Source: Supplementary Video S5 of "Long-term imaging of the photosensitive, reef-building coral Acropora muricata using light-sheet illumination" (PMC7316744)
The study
The authors build a wide light-sheet microscope for small living colonies of the stony coral Acropora muricata, and film polyps, tissue and symbiotic algae under different amounts of excitation light.

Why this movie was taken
It is the higher-irradiance condition (488 nm laser, 82.6 mW/cm2) in a set that also includes a lower irradiance (18.4 mW/cm2) and low white light. The fragment had just been moved from its aquarium to the observation vessel, which leaves polyps retracted at the start. Nothing is stained: green is coral tissue autofluorescence, magenta is chlorophyll autofluorescence of the symbiotic algae (zooxanthellae). The light-sheet enters from the side and the camera looks from above; the skeleton is opaque and casts shadows. A polyp has tentacles and sits in a cup-shaped skeletal cover, the corallite. Single panel, one polyp; the printed clock runs from 0.0 h to 3.0 h over 116 frames, so about 1.6 min per frame if evenly spaced. The projection method for this movie is not stated, and no scale bar is seen in the frames supplied.

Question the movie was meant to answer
What do the polyp and the two autofluorescence signals do over three hours at this irradiance?

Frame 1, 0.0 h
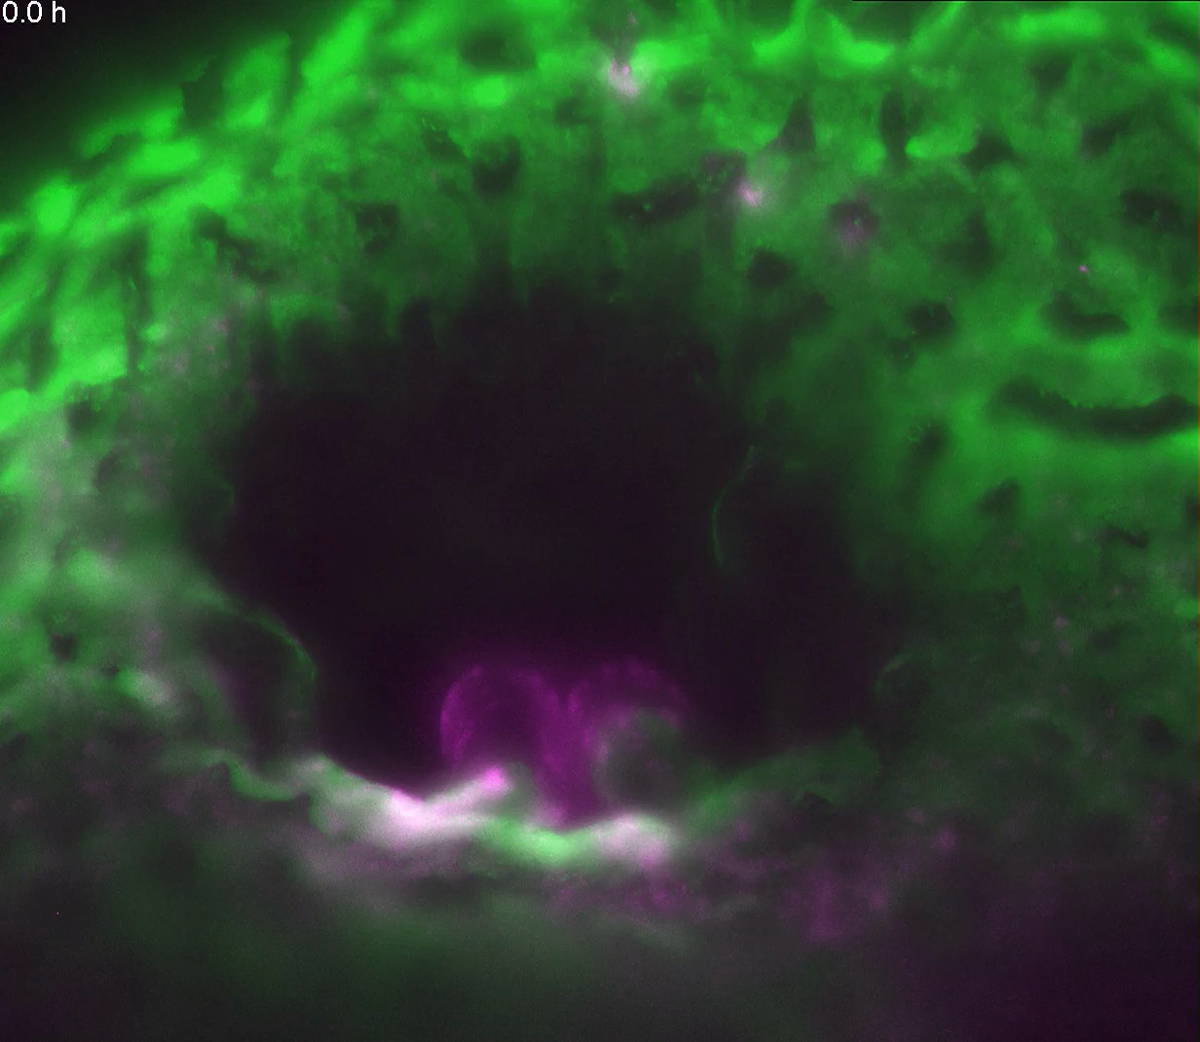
An *Acropora* polyp is a hydraulic animal: two cell layers, separated by mesoglea, surround a water-filled gut, and algae live inside cells of the inner layer. Muscle contraction expels water and pulls the polyp into its corallite; in corals generally, relaxation and ciliary refilling push the tentacles out again. The algae supply photosynthetic sugars, and their chlorophyll emits part of the absorbed light it does not use. The host's autofluorescence probably comes mainly from GFP-like proteins, whose role in light protection is still debated. The experiment asks whether the polyp recovers from handling and re-extends under fairly strong blue light, which also drives photosynthesis, and whether either signal changes.

At the start the polyp is withdrawn. The corallite mouth is a largely empty, dark cup, though skeletal shadow may hide tissue deeper inside. Host fluorescence is strong in the tissue sheet covering the corallite wall and surrounding skeleton, where the dark gaps are probably skeletal relief or pores. Just inside one rim, two short rounded lobes carry chlorophyll signal, brightest along their edges, as expected if algae line a hollow wall. They are probably contracted tentacles. Beside them, host and algal signals overlap in a bright fold of tissue. One frame cannot separate stress from ordinary retraction.

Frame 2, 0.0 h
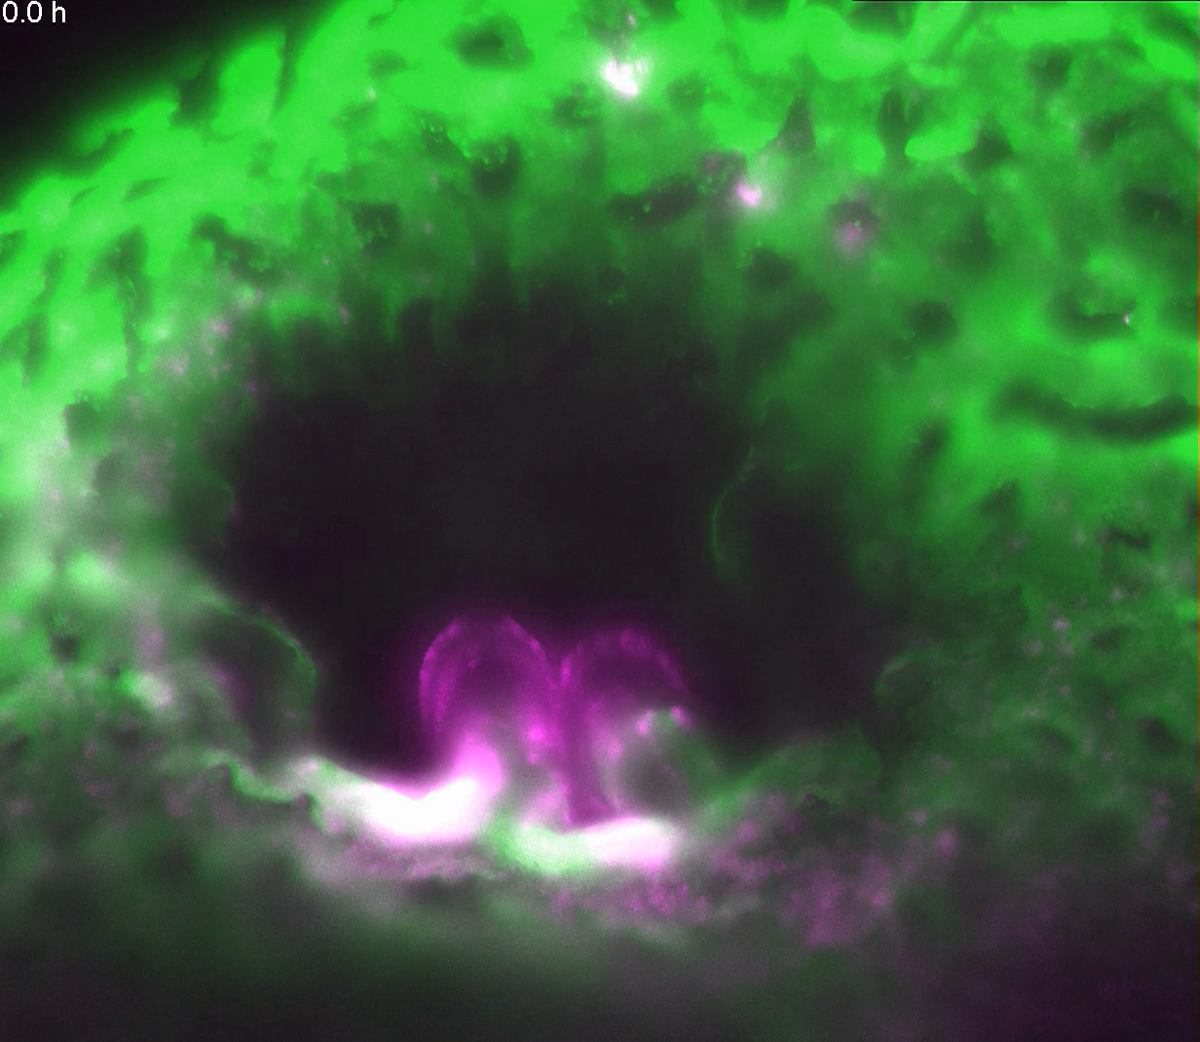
The polyp has begun to re-inflate. Within the few minutes the clock still rounds to 0.0 h, both lobes swell upward from the rim into the empty cup, the left one further and also wider, while the corallite and surrounding tissue hold still. This is therefore movement of soft tissue, not drift of the colony. Probably the retractor muscles are relaxing and gut fluid is filling the lobes. Their algae now form a beaded line along each dome around a dimmer centre, which strengthens the reading of hollow tentacles with algae in the inner layer. A smaller rounded body with host fluorescence at the base of the right lobe now shows algal spots at its top, and may be another tentacle tip.

Host and algal signals brighten together, and even the empty cup lightens, so this is mostly a change in illumination or display. New GFP-like protein could not accumulate this quickly; a light-induced rise in chlorophyll emission could contribute but cannot be separated here.

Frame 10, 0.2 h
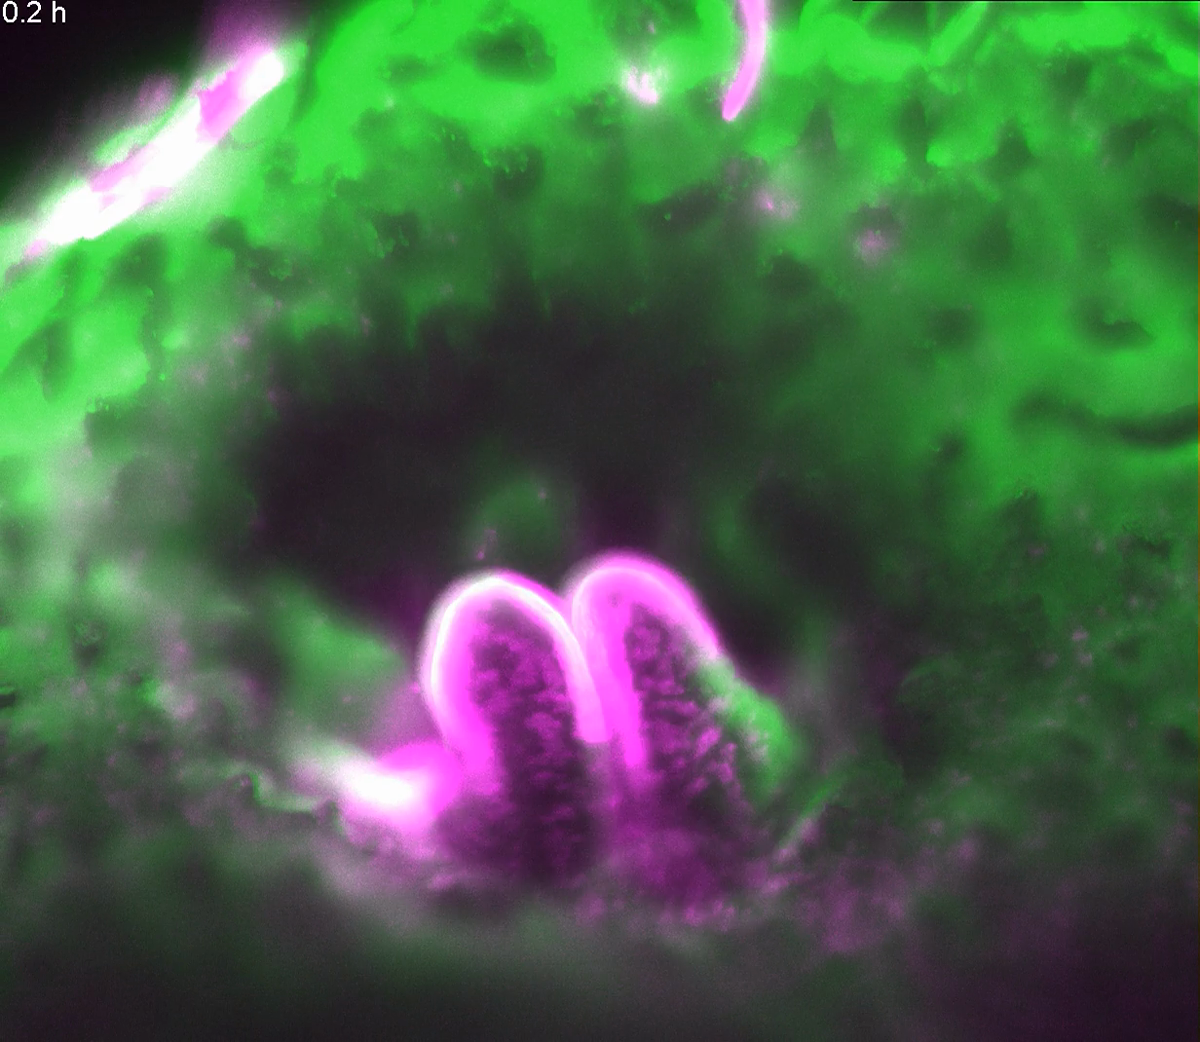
The polyp is re-extending in pulses. Its two lobes first sink almost to the rim within about three minutes, then partly refill; the left one rears up alone and flattens again, and finally both swell back and end taller than before. Such quick reversals suit muscle contraction alternating with relaxation and refilling of the gut, so my earlier reading of steady re-inflation was too simple.

As the lobes refill, a bright chlorophyll band outlines each dome, and scattered algal patches fill the dimmer centre. This fits a hollow tentacle whose algae-bearing wall is cut by the sheet along its edge. The stronger chlorophyll signal probably reflects algae packed together in contracted tissue, or tissue moving into the sheet; minutes are too short for algal growth.

Host-fluorescent tissue also appears inside the cup, perhaps oral disc or more tentacles. Rod-like and tapering chlorophyll-bearing structures arrive beyond the corallite. They look uniformly bright, without the patchy algae of these tentacles, although saturation could hide patches, so drifting filaments are as likely as neighbours' tentacles and colony-wide recovery cannot be inferred. At this irradiance, blue light has not prevented extension so far.

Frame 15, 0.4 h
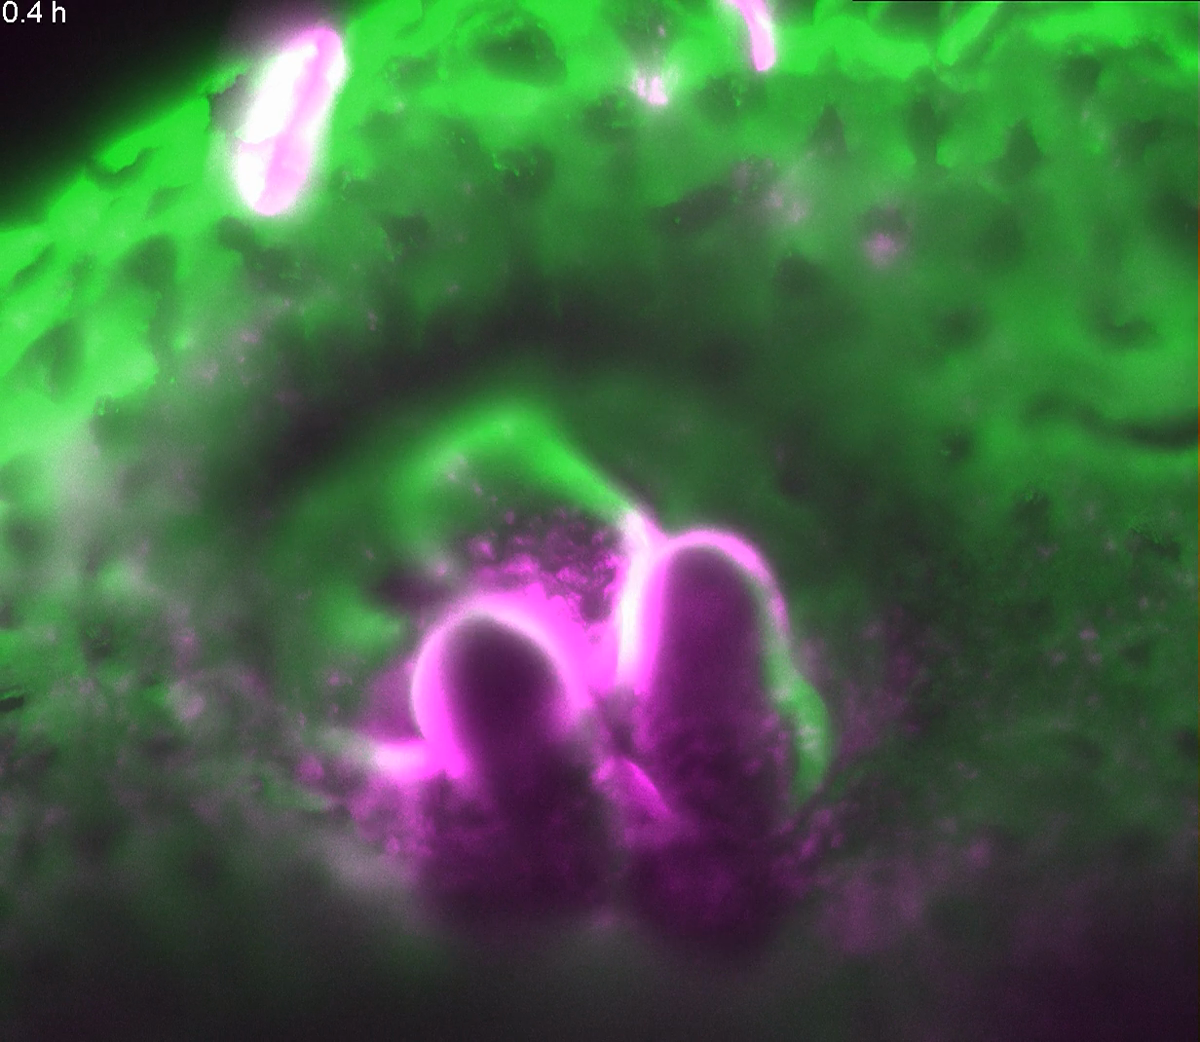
The polyp's body now seems to be rising, not just its tentacles. Host-fluorescent tissue behind the two tentacles, barely visible at 0.2 h, climbs steadily into the cup and spreads as a broad fold that meets the right tentacle at a bright junction. Late in the interval, algae-speckled tissue appears below the fold. This is probably the oral disc or upper body wall, lifted as the gut refills, although another tentacle remains possible. The fold's strong host signal and sparse algae suggest that the two partners are distributed unevenly.

The tentacles move independently: the left one widens, then drops within one or two minutes and stays shorter, while the right one lengthens slightly and leans away. Local muscle contraction, on top of shared gut pressure, would explain this. Their algal patches give way to smooth, dim centres within bright rims, more likely because the wall thins or leaves the sheet than because chlorophyll bleaches.

The rod-like structures outside the corallite also swing and bend, but water movement could do this as well as muscle, so they do not show that neighbouring polyps are active.

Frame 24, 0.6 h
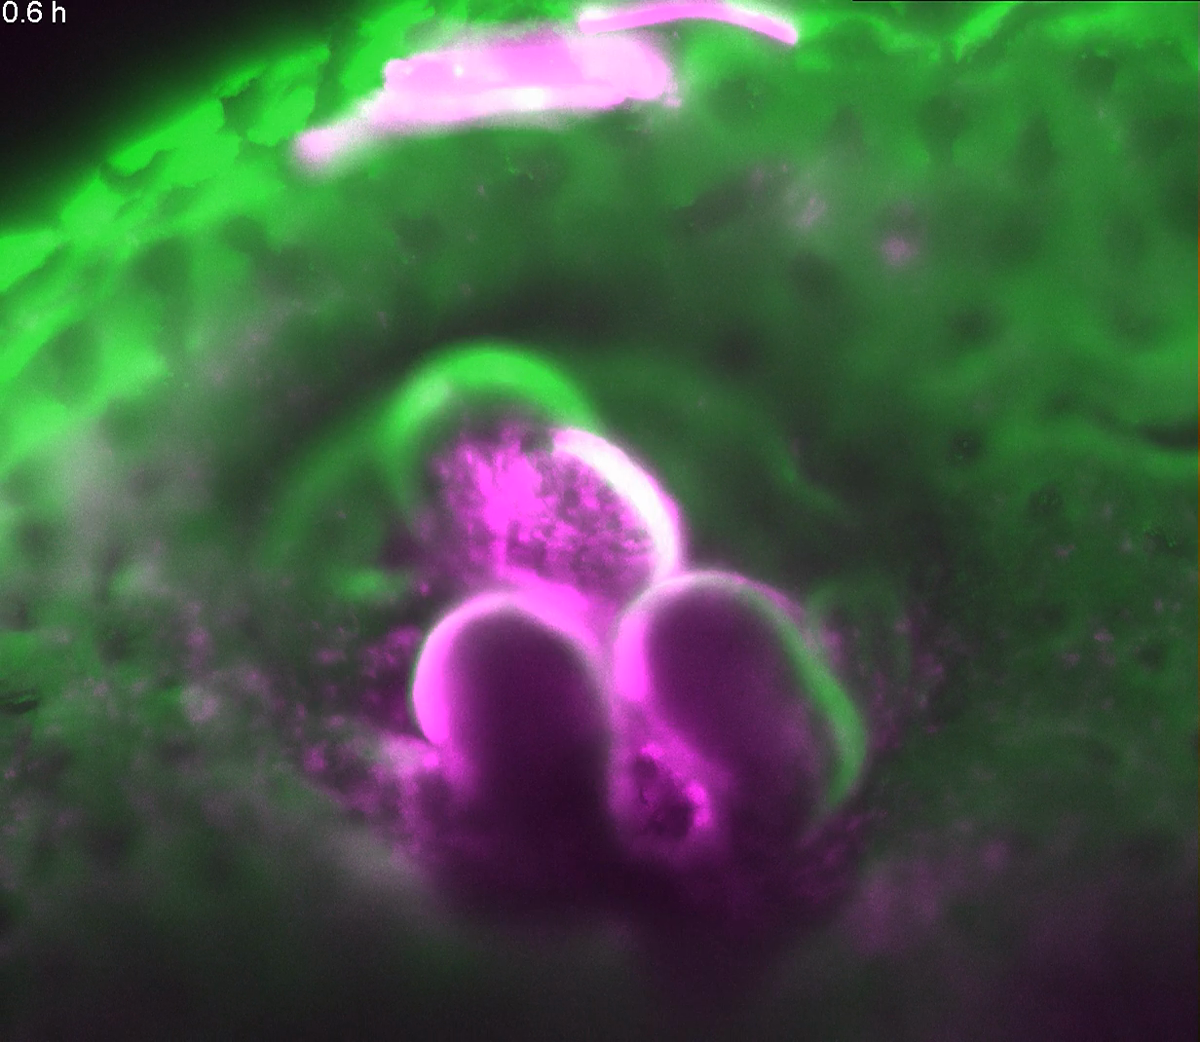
The polyp is now raising a third rounded lobe behind the first two tentacles. It swells, partly sinks, then rises above them as a dome with dense algal clusters, a bright rim on one flank and a host-fluorescent arc behind it. I now favour another tentacle over my earlier reading of oral disc or body wall, though the arc may still belong to the disc.

The front tentacles keep changing shape independently. The left one leans outward, straightens, and alternates between narrow and broad; the right one shortens and widens. Such changes suit a fluid-filled tube whose wall muscles redistribute or exchange water with the gut. The right tentacle's algal mottling strengthens, then largely smooths out within minutes, which argues against bleaching and for a wall that folds, stretches or shifts in the sheet.

Between their bases, a small algae-rich ring with a dark centre appears, perhaps another tentacle tip or a tissue fold. Outside the corallite, one rod-like chlorophyll-bearing body swings round and smears into a longer outline, so it is probably moving while being recorded rather than growing longer.

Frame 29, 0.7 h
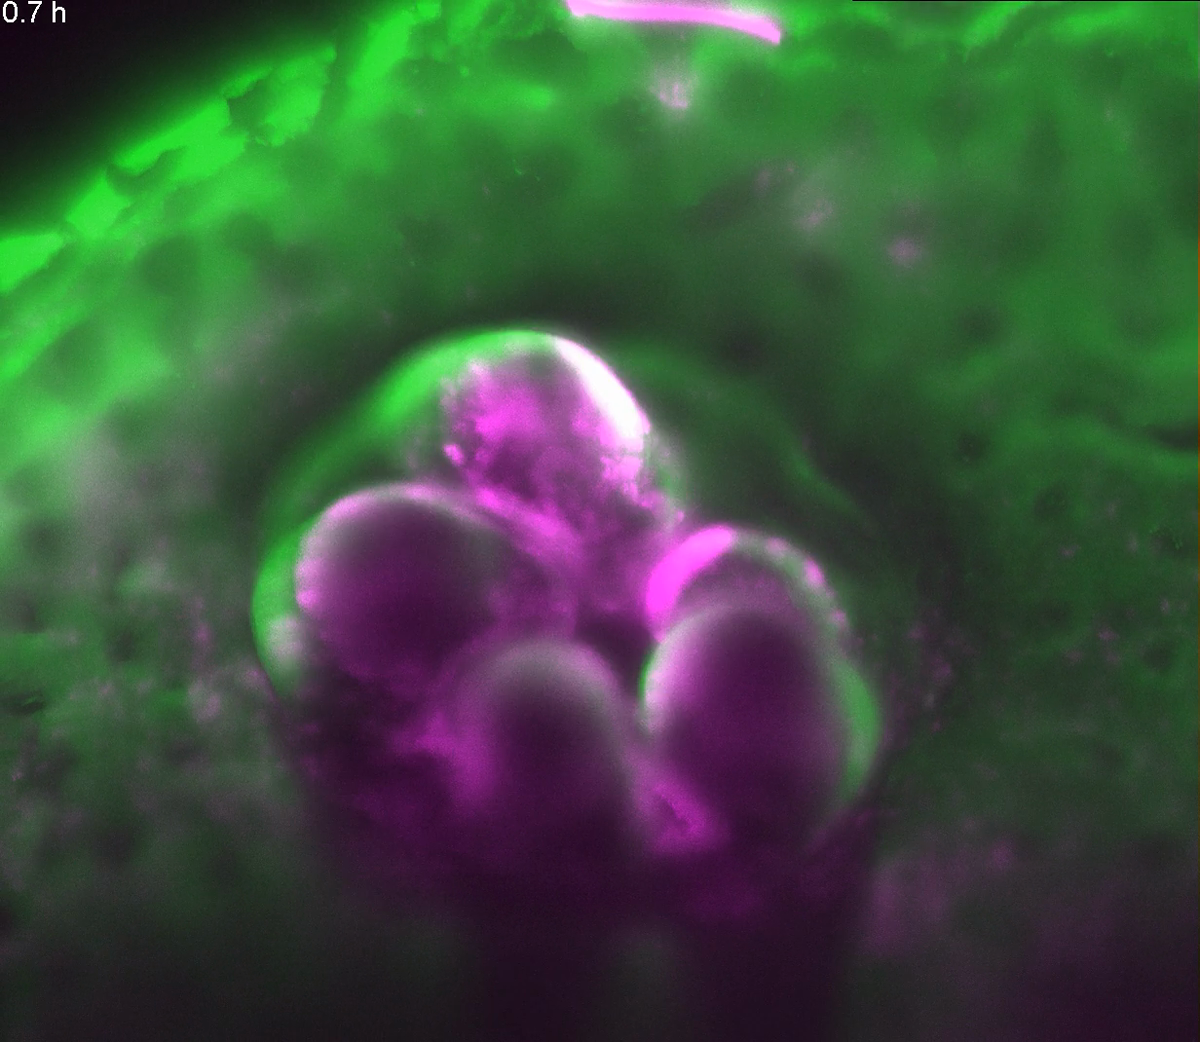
The polyp is opening its crown: after a brief dip of the rear lobe, two more rounded lobes rise within about five minutes, one behind each front tentacle. Five now surround a dark centre, probably the oral region. Their near-simultaneous rise suggests that a shared increase in gut pressure is filling them, while the front left tentacle shortens independently.

The new left lobe emerges with a beaded algal wall, then swells into a smooth dome. This again suggests that filling spreads the algae-bearing wall or moves it out of the sheet. Host fluorescence now borders the outward-facing sides of the rear, left and right tentacles, so the earlier arc is more likely outer tentacle or body wall than oral disc.

Beyond the corallite, a chlorophyll-bearing rod appears briefly as a chain of separate streaks that reaches the crown's flank, then vanishes. It was probably drifting or swimming while successive planes were recorded, and is probably the rod seen at 0.6 h, so that body is not a fixed tentacle. The crown shows no closure as it passes.

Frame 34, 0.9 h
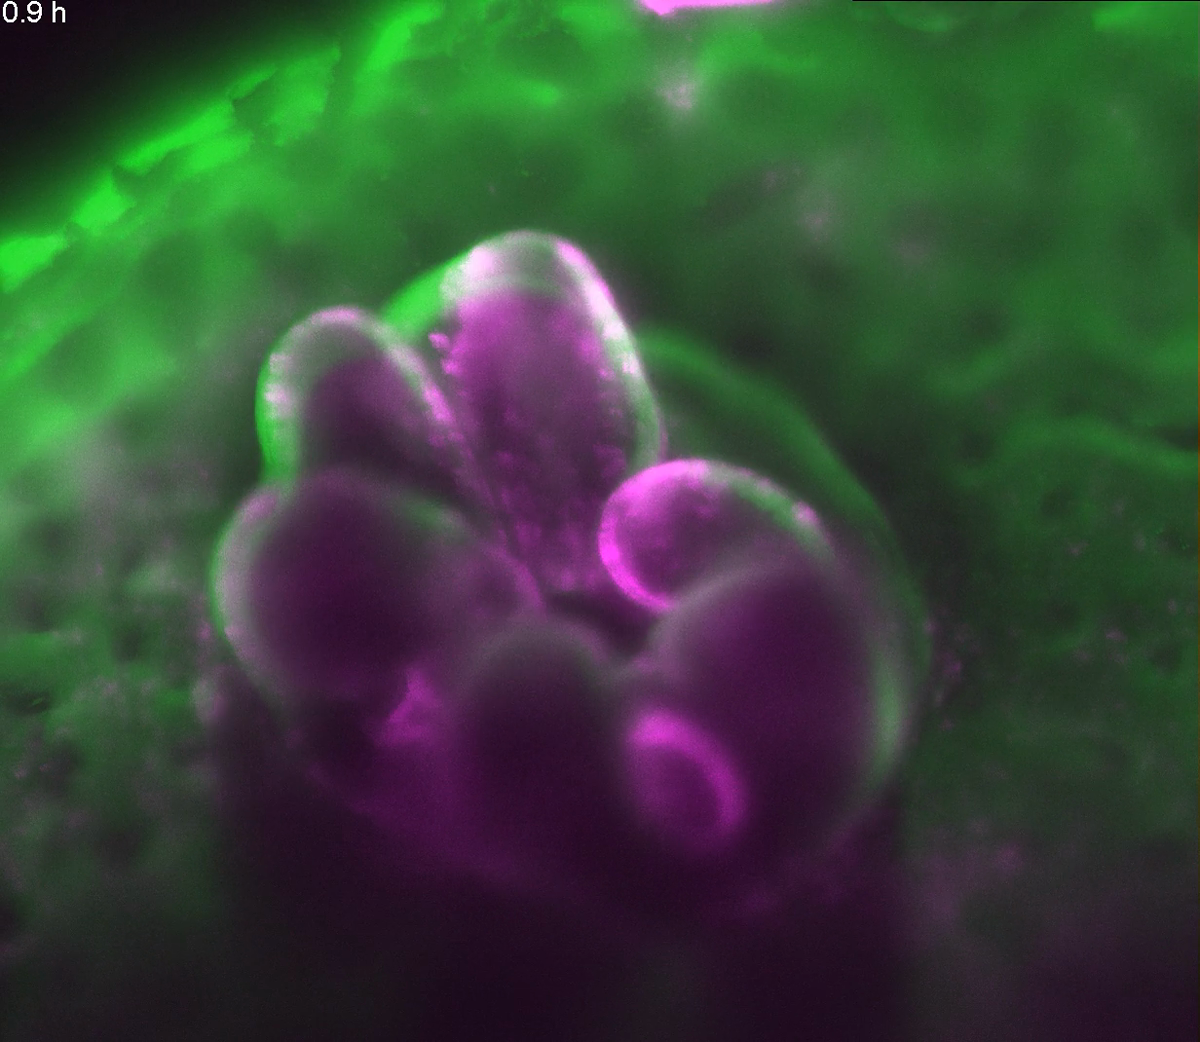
The polyp is extending its crown outward and upward, and a sixth tentacle has joined it. The rear tentacle lengthens from a dome into a finger during the first few minutes, then largely holds. As it stretches, its dense algal clusters become smaller spots strung along the wall, as expected if the algae are carried within the expanding tissue.

The sixth tentacle springs up between the rear and left ones in about two minutes, first slender with a beaded algal edge, then broader and smoother. That speed suits a folded tube filling with gut fluid, not growth. The left and right tentacles also spread apart, and the host-fluorescent arc on the right bulges outward, probably body wall distended by the same pressure.

The small algal ring near the right tentacle enlarges and rounds, so I now favour another tentacle tip over a fold. The front tentacles dim as the crown's shadow widens; shading explains this more readily than chlorophyll loss.

